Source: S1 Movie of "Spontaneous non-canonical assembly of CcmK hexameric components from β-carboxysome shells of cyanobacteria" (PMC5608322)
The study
Carboxysomes are protein-shelled compartments for CO2 fixation. The authors use atomic-force microscopy (AFM), mutants and simulations to ask how purified CcmK proteins, which are hexamers in solution, arrange themselves on a flat support.

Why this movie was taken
To follow the behaviour of one protein on the support from the beginning. No cells are filmed. The sample is CcmK1 of Synechocystis sp. PCC 6803, made in E. coli, with a C-terminal TEV site and four-histidine tag. With the high-speed AFM probe already engaged above mica in 50 µL buffer (10 mM sodium phosphate, 300 mM NaCl, pH 6.5), 50 µL protein (40 µg/mL) was injected. Single panel, no fluorescent marker; the orange-brown shading is presumably height, brighter being higher, but no colour key is given. Stated rate is 4 s per frame for 1 h; the file has 906 frames. No clock or scale bar is visible in the two frames checked; field size is not stated. Frames are not aligned, and image quality is limited.

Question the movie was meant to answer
What happens on the mica surface over time after the protein is added, and where?

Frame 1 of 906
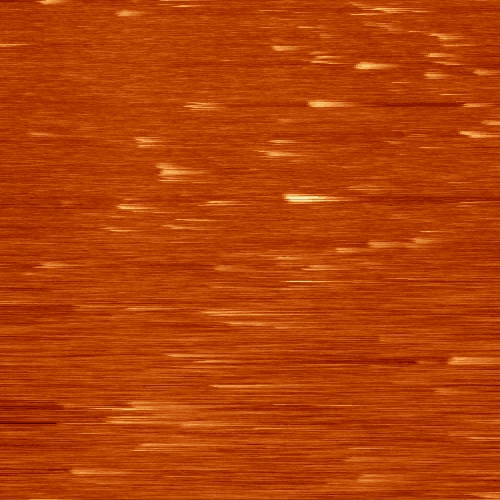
CcmK1 is one of the small proteins that tile the facets of the β-carboxysome, the compartment where cyanobacteria concentrate CO2 around Rubisco. Six copies form a flat hexamer, known from crystal structures to be roughly 7 nm across with a central pore, and in related shell proteins hexamers can join edge to edge into sheets one molecule thick. Here the hexamers have no cell, cargo or partner shell proteins, only negatively charged mica, which can capture them from solution and confine them to a plane. The experiment asks whether the hexamers stay scattered, pile up, or nucleate and grow ordered patches by lateral contact.

At this point the support looks essentially bare: a flat, low background carries only sparse raised spots, with no continuous layer or lattice. These spots are probably protein that has just landed, or small aggregates, but they could also be contaminants, and whether injection has already happened cannot be told from this frame. Many are smeared along single scan lines, so material may be weakly held and moving under the probe, although imperfect tip tracking would give similar tails. Single hexamers are not resolved, so no assembly can be claimed yet.

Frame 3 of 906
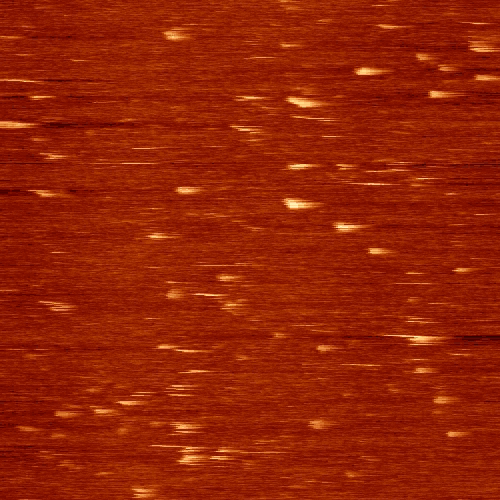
CcmK1 still shows no sign of assembling: the mica carries isolated raised particles, with no patch, sheet edge or continuous layer. Somewhat more compact particles are distinguishable than before, as expected if protein is starting to adsorb, but the clearer imaging could itself reveal particles already there, so I would not call this net binding yet. The darker background is probably a rescaled height display rather than a change in the support.

A few of the brightest particles reappear in nearly the same places, so some are probably held firmly enough to survive repeated scanning. Others have no obvious counterpart, and flecks only one or two scan lines thick suggest material that binds briefly or moves during the scan. The broader particles nearly all trail in the same direction, which favours tip-tracking lag over the particle movement I suggested earlier. If these are CcmK1, lateral contacts have not yet produced a detectable stable nucleus.

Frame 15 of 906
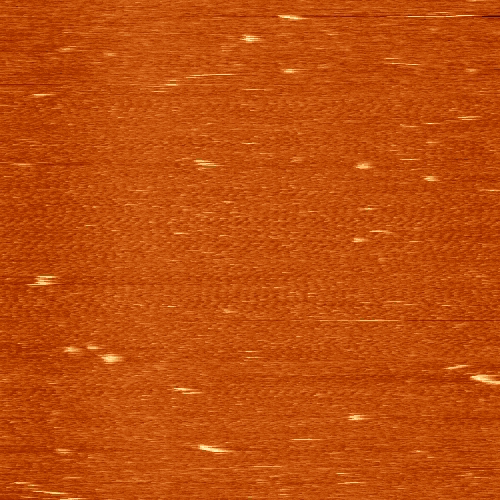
CcmK1 is not yet visibly accumulating on the mica. Raised particles have become fewer and mostly smaller, so the hint of early adsorption has not grown into net binding. Some material has probably detached or been swept away by the probe, although drift of the field and reduced sensitivity to height could also lower the count.

A neighbouring pair and another particle to one side keep nearly the same arrangement across several scans. These sites are therefore firmly held, but none enlarges into a patch. Other particles come and go, consistent with weak, reversible contact.

The background has acquired a fine, repeating ripple. A close-packed hexamer film could look similar, but this texture appeared in only part of a scan, stopped along a scan line, then weakened and returned, so vibration or feedback noise is more likely. No sheet edge is visible, and lattice formation cannot be claimed.

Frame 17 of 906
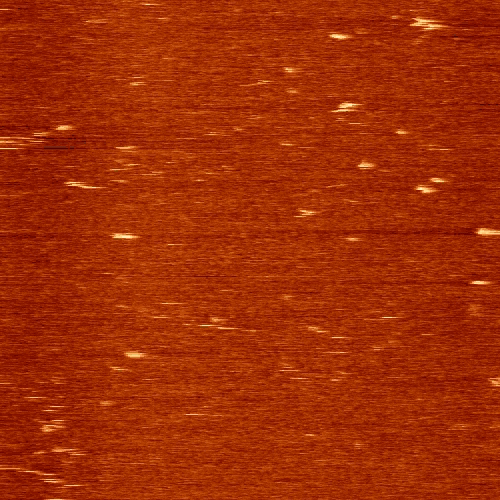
CcmK1 still forms no patch or sheet; what the support shows is turnover of scattered particles. A few sites persist: several small particles on the right side of the field reappear in almost the same positions, so the field has drifted little and these are probably well anchored. Elsewhere the population has been reshuffled. A group of three close particles is gone as a group, leaving one compact particle near its former place, which may be a survivor, a displaced member or a new arrival. Any hold there was therefore temporary, and being close together was not enough to make a lasting cluster.

Thin single-line flecks are somewhat more numerous, which fits brief landings or material moved by the probe, but the change is too small to call net adsorption. The fine background ripple has vanished within about one scan, while a settled film of hexamers would be unlikely to disappear so uniformly, so this strengthens the noise explanation.

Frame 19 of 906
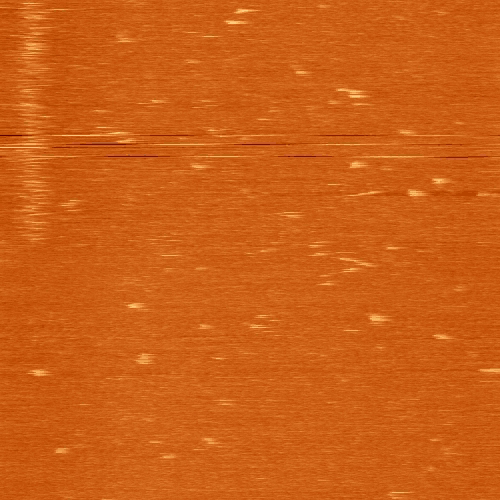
CcmK1 is still turning over as separate particles, without joining into a patch. Several anchored sites on the right side, including the close pair, return in nearly the same places, so these particles survive another pass of the probe and the field has hardly drifted. One of the brightest particles on the left side is gone, while compact particles now sit at several formerly bare or merely flecked sites in the middle and lower field. That exchange fits reversible binding, perhaps with slightly more capture than loss, but the gain is too small and too recent to call accumulation.

The ragged vertical strip near the left edge is probably not a growing CcmK1 sheet: it recurs at the same point of each scan line, then stops abruptly. With the alternating streaks crossing the field, it suggests a mechanical or feedback disturbance, possibly from injection, though that cannot be confirmed here. The paler background looks like another height rescaling rather than a protein layer.

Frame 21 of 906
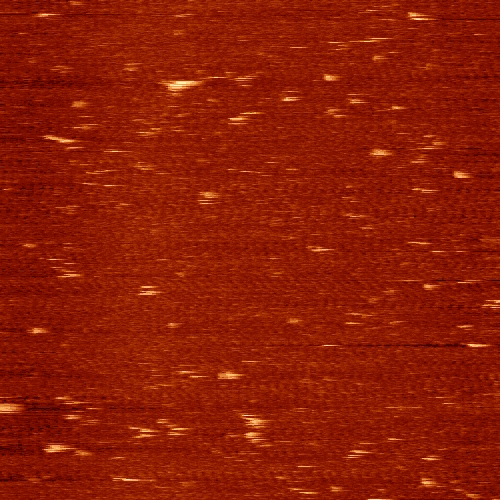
CcmK1 now appears to be landing faster than it leaves, though still as separate particles. Raised spots and brief flecks are more numerous across the whole field, from upper edge to lower, with no favoured starting point, and the number has roughly doubled over the last two scans. The stronger contrast reveals faint material, but the increase remains when particles are judged against the noise of each scan, so some real arrival is likely. The disturbance has stopped and its left-hand strip has vanished, so that strip was not a sheet. More particles straight after it would fit protein mixing in after injection, but this remains a guess.

The previous particles, including the close pair I called anchored, can no longer be matched. The whole arrangement is lost in one scan, so the field probably jumped during the disturbance, and no particle can safely be called new or lost at its own site.

A few streaks slant over neighbouring scan lines, as if weakly held particles slide or are pushed during imaging. Loose groups in the lower field remain broken into flecks, so no stable nucleus is evident.

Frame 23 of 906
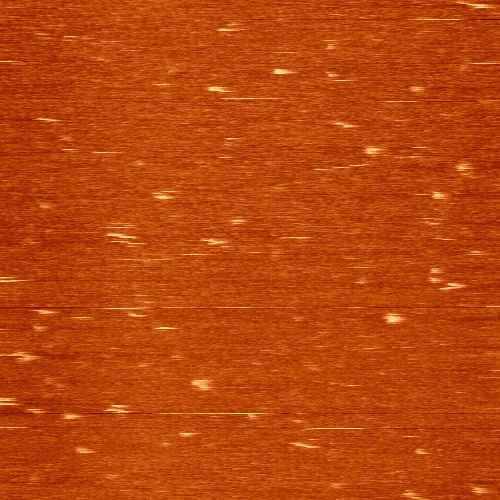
CcmK1 is exchanging on and off the mica, or shifting along it, rather than building up. The gain in particles I inferred at the last step has not continued: the number of distinct particles is similar or slightly lower, and the paler background is again probably height rescaling that hides faint material.

Turnover is widespread. The tall particle in the upper left has no secure match, and the loose groups near the lower edge have dispersed, while a compact particle now sits at a formerly bare site right of centre. Two particles on the right side have plausible partners close by, but their displacements differ, so simple drift of the field cannot explain everything. Some particles probably slide or are pushed, and a slanting chain of flecks across several scan lines fits that.

Near the right side a few particles lie close together but remain separate. Such encounters have not yet produced a lasting nucleus, suggesting that contacts are still too few or too brief.

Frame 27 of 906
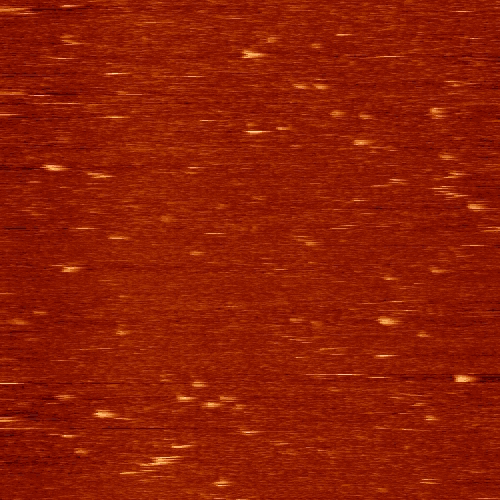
CcmK1 is still exchanging at scattered sites without building up. The mica carries a similar number of separate particles, and the darker background looks like another height rescaling. One unusually tall object appeared at the right edge of the field and was gone by the current frame. It was probably a loosely held aggregate or debris rather than a growing sheet, which should persist and spread.

The bright particle right of centre, below mid-field, seems to have stayed in place, but its site looked empty in an intervening scan. Loss and recapture, or a different particle, is therefore as likely as firm anchoring.

Several particles now lie near one another in the lower field, yet bare mica still separates them, so they do not amount to a nucleus. Below them, a slanting smear spans several scan lines, as if weakly held material shifted while being scanned. Brief residence and movement probably still limit lasting hexamer contacts, although the probe itself may be displacing particles.

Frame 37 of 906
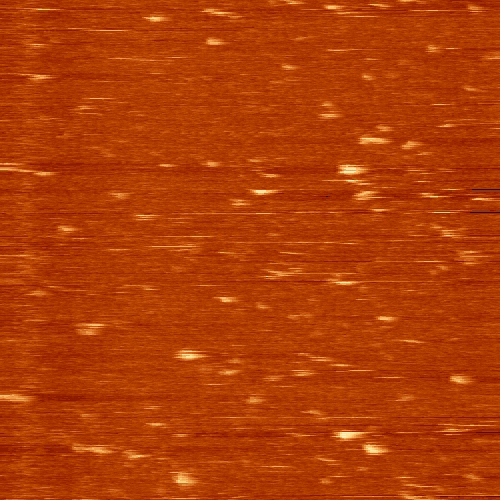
CcmK1 is now building up slowly on the mica as separate particles, although most still come and go. The number of particles has climbed by roughly a third over the last few scans, continuing an uneven rise since the sparse early scans, so arrivals now exceed losses. Only about one particle in five is found again at its site in the next scan, some of them by chance, so most binding is still brief.

A few sites hold material far longer. One particle near the right edge of the field, below mid-height, stays close to the same place in every scan, so it is probably firmly bound and drift is small. The site right of centre is also occupied again after another apparently empty scan, which fits a favoured capture spot or a particle that is sometimes missed.

A loose group now occupies the upper right, but its members change spacing and number each time instead of packing together. These may be short-lived hexamer clusters, yet random crowding or pre-formed aggregates would look the same. Two tall particles in the lower right are new and untested for persistence.

A faint left-hand strip has returned, so the disturbance I said had stopped is intermittent. No stable, growing sheet is visible.

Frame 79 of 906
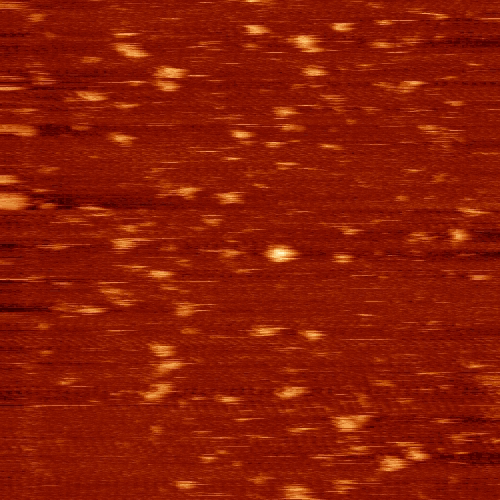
CcmK1 has accumulated on the mica as separate particles or small clusters, and some now stay put. The number of particles rose by a further third, mostly within the first few scans, then levelled off. Compact raised objects are spread all across the field, so capture has no favoured place. The rise has outlasted several changes in height display, so rescaling alone cannot explain it.

The plain change is in residence: about a third of the particles are now found again in the next scan, against roughly a fifth before. Firm binding is clearest for the tall object near the centre and another in the lower right, which shift together by the same small amount, as anchored material under slow drift would. Neither spreads laterally, so these could be aggregates rather than growing nuclei. A close pair in the upper left and one in the lower right have also survived a recheck, while many neighbours still exchange.

One disturbed scan drew particles out along the slow scan direction and shifted the field, so the anchored sites here cannot be matched to earlier ones. The rise was already under way by then, so that disturbance did not start it.

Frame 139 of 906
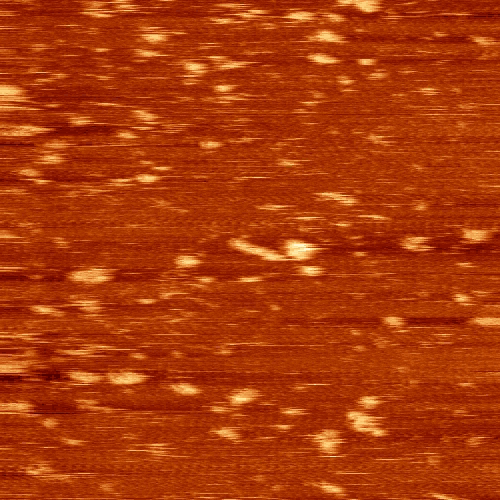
CcmK1 is now adding to its particles more than adding new ones: their number has stayed level through this interval, while particles have become broader on average and cover more of the mica. Growth of existing clusters, or merging of neighbours, would give this pattern, although most small particles still exchange from scan to scan.

Material is being retained around a few anchored sites. The tall object near the centre has survived throughout with little drift. It first gained separate particles beside it; then these linked into a slanting arm on its left flank, which has kept much the same shape over several scans. This is the first candidate for growth by lateral contact, perhaps clusters joining edge to edge. A fibrous aggregate is also possible, and no lattice is resolved. A tip artefact is less likely, because other tall objects lack such an arm.

A close pair in the lower right also persists and has become broader, without spreading into a sheet. The upper-left pair I treated as firmly bound was soon lost, so its hold was temporary. The paler final background is probably rescaling.

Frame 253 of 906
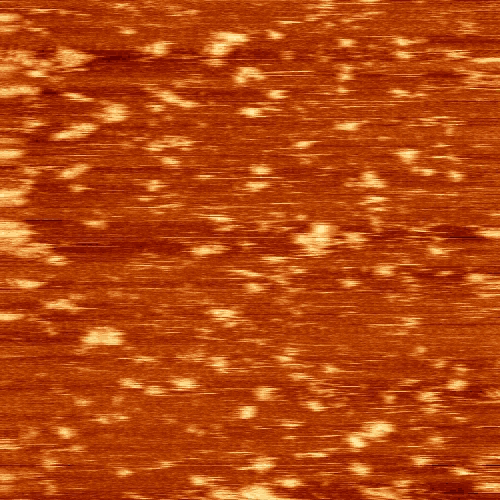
CcmK1 is still covering more of the mica, in fits and starts. The raised fraction grew early in this interval, stalled for some time and rose again toward its end, while the number of separate particles changed little. The gain therefore comes largely from broader or newly merged clusters, spread from the upper edge to the lower, rather than from a burst of new landings.

The slanting arm I proposed as a first case of lateral growth broke into separate particles within a few scans, and short chains then re-formed and broke again beside the same object. Contacts between neighbouring clusters are evidently easy to make and easy to lose. The tall central object itself remains and has become broader; it may be capturing clusters at its edge, although a flattening or rearranging aggregate would look similar. A second site, near the upper edge left of centre, has held material through most of the interval, changing shape without spreading.

Broader clumps now recur along the left margin, but scan distortion there makes growth uncertain. The lower-right pair was also lost for a time, so its site was probably reoccupied. No lattice or expanding sheet is visible.

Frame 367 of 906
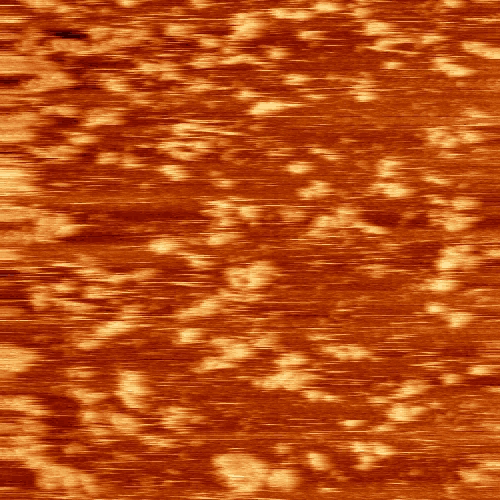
CcmK1 has formed its first lasting patch, near the lower edge just left of centre. Clustered material persisted there, changed shape and ended as a broad patch with a smaller neighbour, so lateral contacts at this site now hold hexamers better than isolated binding does. Over the rest of the mica, particles changed little for most of the interval.

The late multiplication of wider, irregular objects is mostly not growth. They broadened across the whole field within a single scan, shrank back several scans later, then broadened again, which protein capture would not do everywhere at once. A change in the probe or in its tracking is the likelier cause, and it exaggerates coverage now. A modest real gain may lie beneath it.

A newer cluster just below mid-field survived a recheck and widened around a faint dip. In contrast, the long-lived central object lost its compact form, leaving looser material nearby; the imaging change may contribute, but anchoring evidently did not ensure growth.

Left-margin clumps persist, with scan distortion still obscuring their size. Bare support separates most clusters, and no lattice is resolved, so disordered aggregates remain possible.

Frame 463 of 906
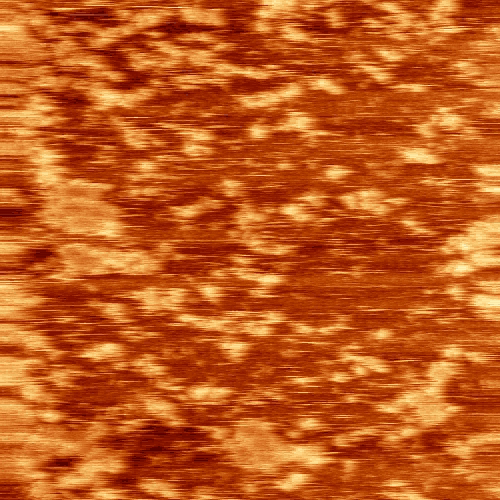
CcmK1 is growing flat patches that persist while smaller particles between them still exchange. The patch near the lower edge has survived throughout, fluctuating at its border. Another, beside the left margin, has spread into the field as a broad plateau, and just below it scattered material consolidated into a second, elongated patch. This favours lateral capture: a hexamer at a patch edge probably has several neighbours holding it. A single contact may not suffice, since the computed binding between two CcmK1 hexamers is two to four times weaker than for other shell hexamers tested (PMC10109471).

The patches have an inner structure. Over successive scans the lower one shows a few low centres ringed by raised walls, and the left one is starting to do so. The plateaus also sit lower than most separate particles, so clusters may flatten as they join, although narrow aggregates would stand out too. This fits one layer, but single hexamers are not resolved.

A newer patch has gathered in the lower right. The brighter cluster near the right edge also persists but may be a thicker aggregate. The cluster around a dip below mid-field has broken up, so not every cluster becomes a stable nucleus.

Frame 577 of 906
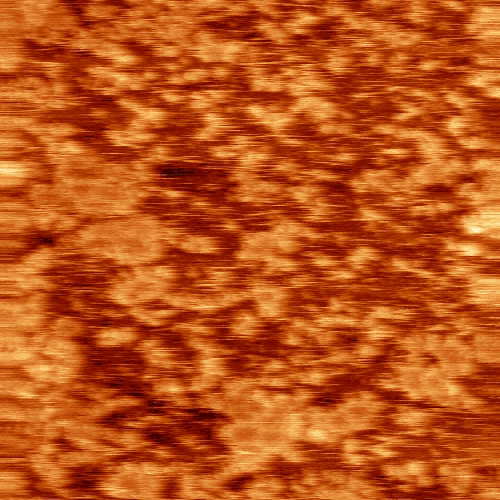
CcmK1 is now spreading across the mica as growing patches, and crowding in the spaces between them. For the first part of the interval coverage stayed level, with loose particles thinning toward the right while the patches held. It then stepped up within about one scan, too abruptly and too widely to be growth alone, so a probe change probably contributes. The steady gain after that step is more convincing.

The lower-edge patch became sharp-edged before extending sideways, and the lower-right one consolidated into a broad plateau. Both grew where they were already anchored, which strengthens the case for lateral capture at patch edges. They grow as a mosaic: the lower patch has gone from a few low-centred cells ringed by raised walls to about half a dozen or more, and the left-hand and lower-right patches show similar cells. Each cell is about a twentieth of the field wide and the cells differ in size, so they are probably clusters of hexamers rather than single ones.

The two left-hand patches enlarged and nearly touch, leaving a narrow seam. The brighter right-edge cluster still looks thicker. The low strip left of the lower patch may be depleted by capture at neighbouring edges, although line levelling could also darken it.

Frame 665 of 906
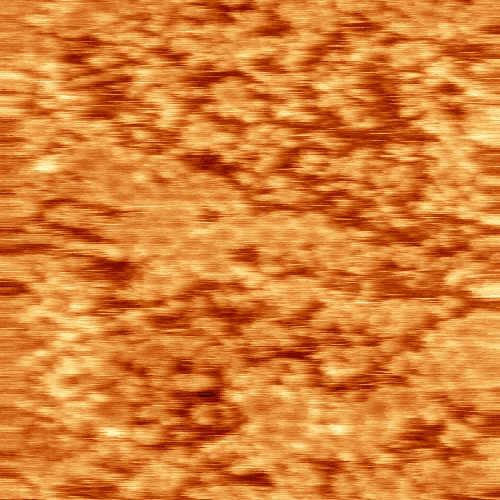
CcmK1 patches are now coalescing: the mica is passing from separate islands toward a connected layer. The two left-hand patches closed most of their seam early on. Meanwhile clusters near mid-field consolidated into a flat patch, and over the last few scans this joined the left-hand one, so the combined plateau reaches across the middle of the field.

Inside the plateaus the mosaic continues, with shallow low centres ringed by raised walls. Most small dimples there are therefore part of the structure rather than unfilled sites, while the deeper low areas between patches are still bare. In the lower patch the cells keep much the same places from scan to scan even as its border advances, so new cells are added at the edge and older ones are retained.

The lower-edge patch also extended sideways, and the lower-right one broadened despite some drift. The low strip between the left margin and the lower patch has largely filled with small clusters, so any depletion there was temporary. Merged regions are no taller than nearby clusters, consistent with a single layer, while the upper right remains granular and keeps reshuffling. The paler display exaggerates coverage, and single hexamers are not resolved.

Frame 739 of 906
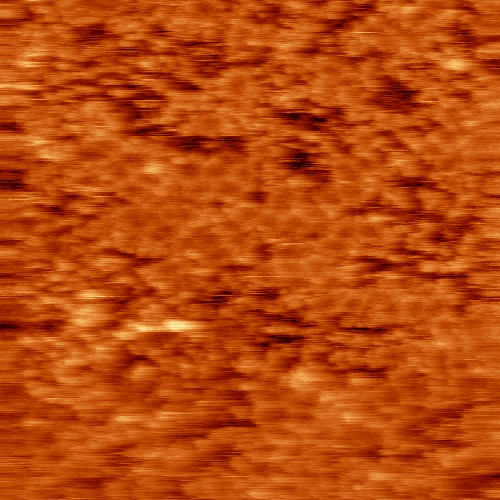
CcmK1 is now closing into a nearly continuous layer, and the remaining bare mica is shrinking to narrow seams and isolated pockets. The granular upper region, which I described as crowded but not locked together, has partly consolidated: a flat patch formed above the central plateau, which spread upward until only a narrow seam separated them. That seam has since broken into pockets. The lower-edge and right-hand patches now touch along part of their length, though a gap in the lower right remains and scan smearing hides some of it.

The layer is a polygonal mosaic, not a smooth sheet. Low-centred cells ringed by raised walls fill the central, lower and right-hand plateaus, mostly with five to seven neighbours and unequal sizes. Identical hexamers packed edge to edge would give one repeat with six neighbours, so each cell is probably a small group of hexamers with a raised rim. In the study's simulation, hexamers on a support also stop at raised-rim patches of 15–20. If cells do stop growing at a set size, the layer spreads by adding cells.

Gaps may persist where neighbouring cells fit badly. An elongated tall object at lower left has persisted across several scans, probably an aggregate. The left side remains rougher.

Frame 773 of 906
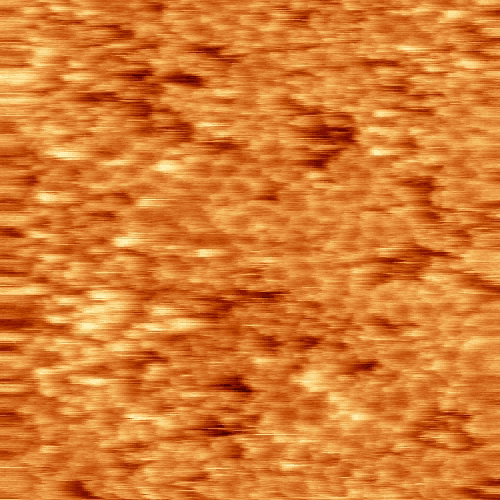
CcmK1 has shifted from spreading to slow, reversible repair of a crowded layer. The central plateau stays joined and its mosaic cells keep their places, while gaps around it narrow, break up and reopen with little net change in the total open area. This is expected if protein at exposed edges exchanges more readily than protein held on all sides; sheets of another shell hexamer also form by a balance of assembly and disassembly (PMC6372710). Along the left flank of the lower patch, a branched gap shrank, reopened, then ended as separate pockets, so closure there is probable but not secure.

Other defects last. The low area above and right of the centre persisted as its pockets shifted and joined, and a pocket in the lower right survived most of the interval before becoming shallower. Poor fit between neighbouring mosaic cells or scarce incoming protein could explain this.

Stable cells beside moving gaps suggest that the cells are firm building blocks and the joints between them the weak points. Beside the persistent elongated object, tall lumps also endure, probably aggregates in or on the layer; the paler display exaggerates them.

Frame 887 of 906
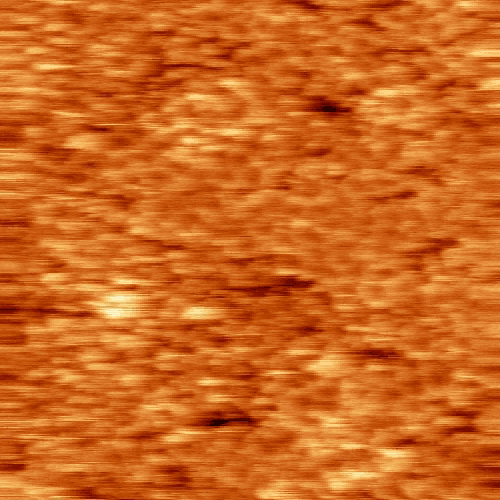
CcmK1 has nearly completed its layer, but not by steady filling. Around the middle of the interval the gaps opened again, to several per cent of the field, and then narrowed to a few separate pockets. The branched gap at upper left widened and contracted to faint seams, the low area right of centre near the top shrank to one compact pocket, and a gap near the right edge rounded up before thinning. Protein probably leaves and rejoins at these rims, where fewer neighbours hold it.

Exchange continues elsewhere: one pocket in the lower patch shallowed, reopened and closed again. Two others, just below centre and near the lower edge, changed shape but never sealed, perhaps because neighbouring mosaic cells fit badly.

Midway, sharper scans showed the mosaic clearly across the central and right plateaus: low-centred polygons of unequal size, most with five to seven neighbours. The same cells recur scan after scan, so the interior hardly exchanges in whole cells. The last scans are more smeared, so fine gaps may be hidden and closure overstated.

The tall lumps at left persist without spreading, as expected of aggregates. New raised material at lower right could be protein on the layer, but no second sheet is evident.

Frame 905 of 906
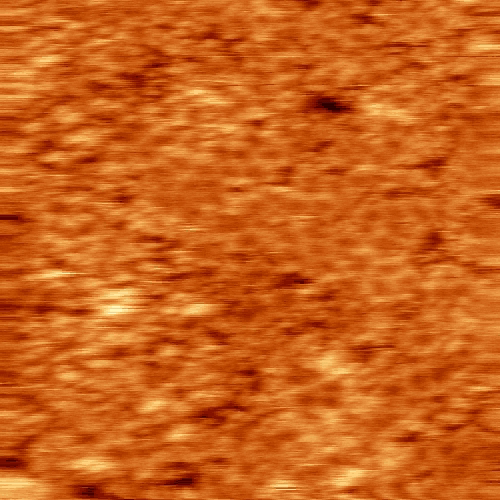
CcmK1 has settled into a nearly complete layer that still exchanges protein at its defects. The pocket near the lower edge became shallower within the first few scans, then lingered as a slanting seam. The long gap just below centre broke up and mostly filled, leaving a small pocket at its right end. Rim capture probably explains both, although smearing makes exact depths uncertain. The pocket right of centre near the top stays open in every scan and has not shrunk, so filling is not inevitable; badly fitting neighbours or an obstructing contaminant could hold it open. Low spots near the lower-left edge also remain variable.

The polygonal mosaic persists across the right and central plateaus, fainter because these scans are blurred. The layer is therefore probably many small hexamer clusters fitted together, not one continuous hexagonal lattice; single hexamers are not resolved. The tall lumps on the left remain without spreading, and the raised material at lower right fluctuates without forming a second sheet. Overall, scattered, reversible adsorption gave way to anchored mosaic patches that grew sideways, merged and kept repairing their gaps.

